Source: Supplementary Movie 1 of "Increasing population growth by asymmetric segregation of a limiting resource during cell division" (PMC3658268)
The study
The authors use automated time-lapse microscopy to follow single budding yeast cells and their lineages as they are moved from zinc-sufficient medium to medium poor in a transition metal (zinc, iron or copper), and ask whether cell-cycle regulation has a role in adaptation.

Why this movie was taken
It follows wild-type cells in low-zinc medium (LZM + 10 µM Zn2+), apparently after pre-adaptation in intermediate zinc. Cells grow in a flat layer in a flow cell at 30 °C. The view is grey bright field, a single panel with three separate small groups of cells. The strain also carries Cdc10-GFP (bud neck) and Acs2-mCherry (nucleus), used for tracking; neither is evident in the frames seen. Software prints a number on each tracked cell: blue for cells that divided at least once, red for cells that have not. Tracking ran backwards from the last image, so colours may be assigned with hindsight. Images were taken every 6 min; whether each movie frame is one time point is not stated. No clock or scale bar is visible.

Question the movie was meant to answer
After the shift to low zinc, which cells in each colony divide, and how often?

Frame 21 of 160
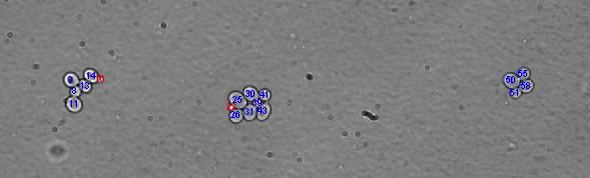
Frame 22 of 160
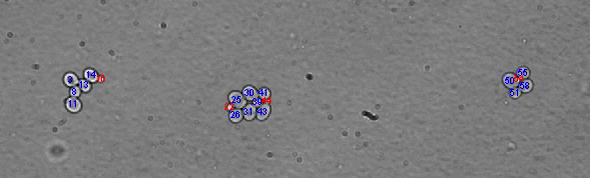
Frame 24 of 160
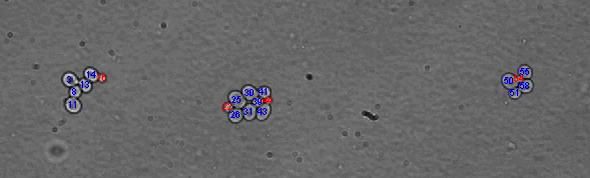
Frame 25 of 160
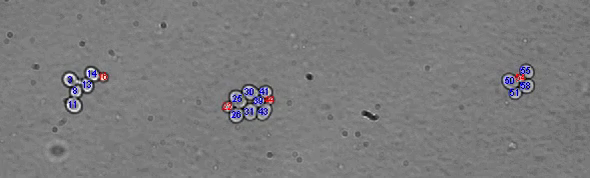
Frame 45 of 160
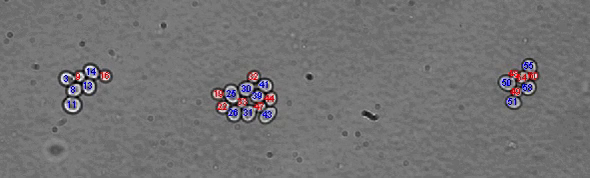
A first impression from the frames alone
Division fate splits by birth date almost at once in three separate families, rather than by mother or daughter status. All sixteen cells first tracked by about frame 21 and marked as dividers include several daughters (8, 13, 14, 26, 39, 41, 43, 51, 55). Apart from 16 and 22, which appear at the boundary, every early cell divides. From 16, 22, 44 and 54 onward, nearly all newborns in every family stay nondividers to frame 160. Daughter identity alone, for example Ace2-linked G1 delay, therefore cannot explain the contrast, because earlier daughters went on to bud. The near-simultaneous boundary suggests that a shared limit is reached by the whole population, perhaps a minimum inherited zinc quota. That cause is inferred. Labels were assigned backward, but cells born in frames 20-45 had over 110 frames in which to bud.

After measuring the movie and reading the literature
Yeast born after two low-zinc hours rarely divide
In three small yeast families in one movie, 9 of 11 cells that appeared in the first two hours of low zinc were marked as dividing later, against 2 of 43 that appeared afterwards, a switch the source paper itself plots and describes.

Two tests this claim would need could not be run: bud-neck rings are not visible in the movie, so each cell's fate is the software's colour, and no other movie repeats the shift in wild type (0 of 4).

Within those limits the reader's observation holds. Three small yeast families start with seven cells. Of eleven more that appear by frame 21, nine are marked as dividers; the two that are not, 22 and 16, come at frames 20 and 21. Of nineteen appearing between frames 22 and 65, each followed for at least 95 frames, two are dividers. Short follow-up does not explain that contrast.

Several things count against a clean switch. Late cells 1 and 2, side by side in the left family, are marked as dividers. Cell 1 does seem to grow a bud from its tip; the bud given to cell 2 appears very late and its parent is uncertain. The right family has no new label between about frames 14 and 22, so its boundary is loose. In the middle family a non-divider precedes the last early divider. An unlabelled bud-like object sits beside non-dividers 42 and 47 late in the movie, so a few buds may have been missed.

The interpretation is half right. Early daughters divided, so being a daughter is not enough to stop a cell. But birth date does not replace mother and daughter status: after the boundary each newborn is a daughter. The movie shows no cause. The paper shows vacuoles shared evenly before about three hours and kept by mothers afterward, large vacuoles in early daughters that divided, and dividing late daughters without Whi5. A minimum zinc quota is plausible, since a zinc-storage mutant splits under milder limitation, but preloading with zinc had no observed effect.

None of this is new. The paper says division is limited to cells born before transfer and their very early progeny, and that daughters born more than two hours after it did not divide. Figure 2A shows these families, and Figure 2B plots the dividers rising from seven to sixteen up to a dashed boundary, near 2.1 h if its unnumbered ticks are 5 h, with one late step. The supplement gives two hours with pre-adaptation and three without, and models a minimum resource for division. What is left is whether cells 1 and 2 are real escapes, which the bud-neck channel could settle.

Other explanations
1. Follow-up artefact: about 0.03. Cells born f22-f65 had at least 95 frames; cell 14 had a bud about 18 frames after its first label and cell 8 probably after about 41. It does apply to births in the last third.
2. Hindsight labels, wrong parents or missed buds: could change a few cells (13, 2, the unlabelled object near 42 and 47) but is unlikely to make the pattern, about 0.05. Fig 2C shows bud-neck rings for one mother and four daughters only.
3. Ordinary daughter G1 delay (Ace2) alone: cannot explain why early daughters divided; but size control is part of the cause since Whi5 is needed. 'Rather than mother or daughter status' is therefore misleading, because after the boundary every newborn is a daughter.
4. Generation or birth order rather than clock time: not separable here, about 0.1; dilution could act through generations.
5. Local crowding: unlikely; red cells also sit at free edges (16, 18, 32), by eye, not measured.

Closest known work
PMC3658268 (opened, the source): same movie, same boundary, same resource-threshold idea; left over here are only the per-cell list and the named late exceptions. PMC4586482 (opened, passages): yeast lacking a functional vacuole arrest in early G1; same link from vacuole to division, but shown with mutants rather than a zinc shift. PMC10359942 (not opened, abstract only): daughter fate after glucose withdrawal depends on the mother's cycle stage; different system. PMC2756959 (not opened, abstract only): Ace2/Ash1 daughter size control.

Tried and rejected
Automatic detection of first labels by tracking coloured pixels was too noisy where labels merge; it agreed with the eye only for separated onsets (22 at f20, 16 at f21, 44 and 54 at f22). Red-pixel totals are zero before f20 but cannot count merged labels. Background brightness flickers (f23-24, f51-58) without changing the labels. A crowding explanation was judged by eye only.

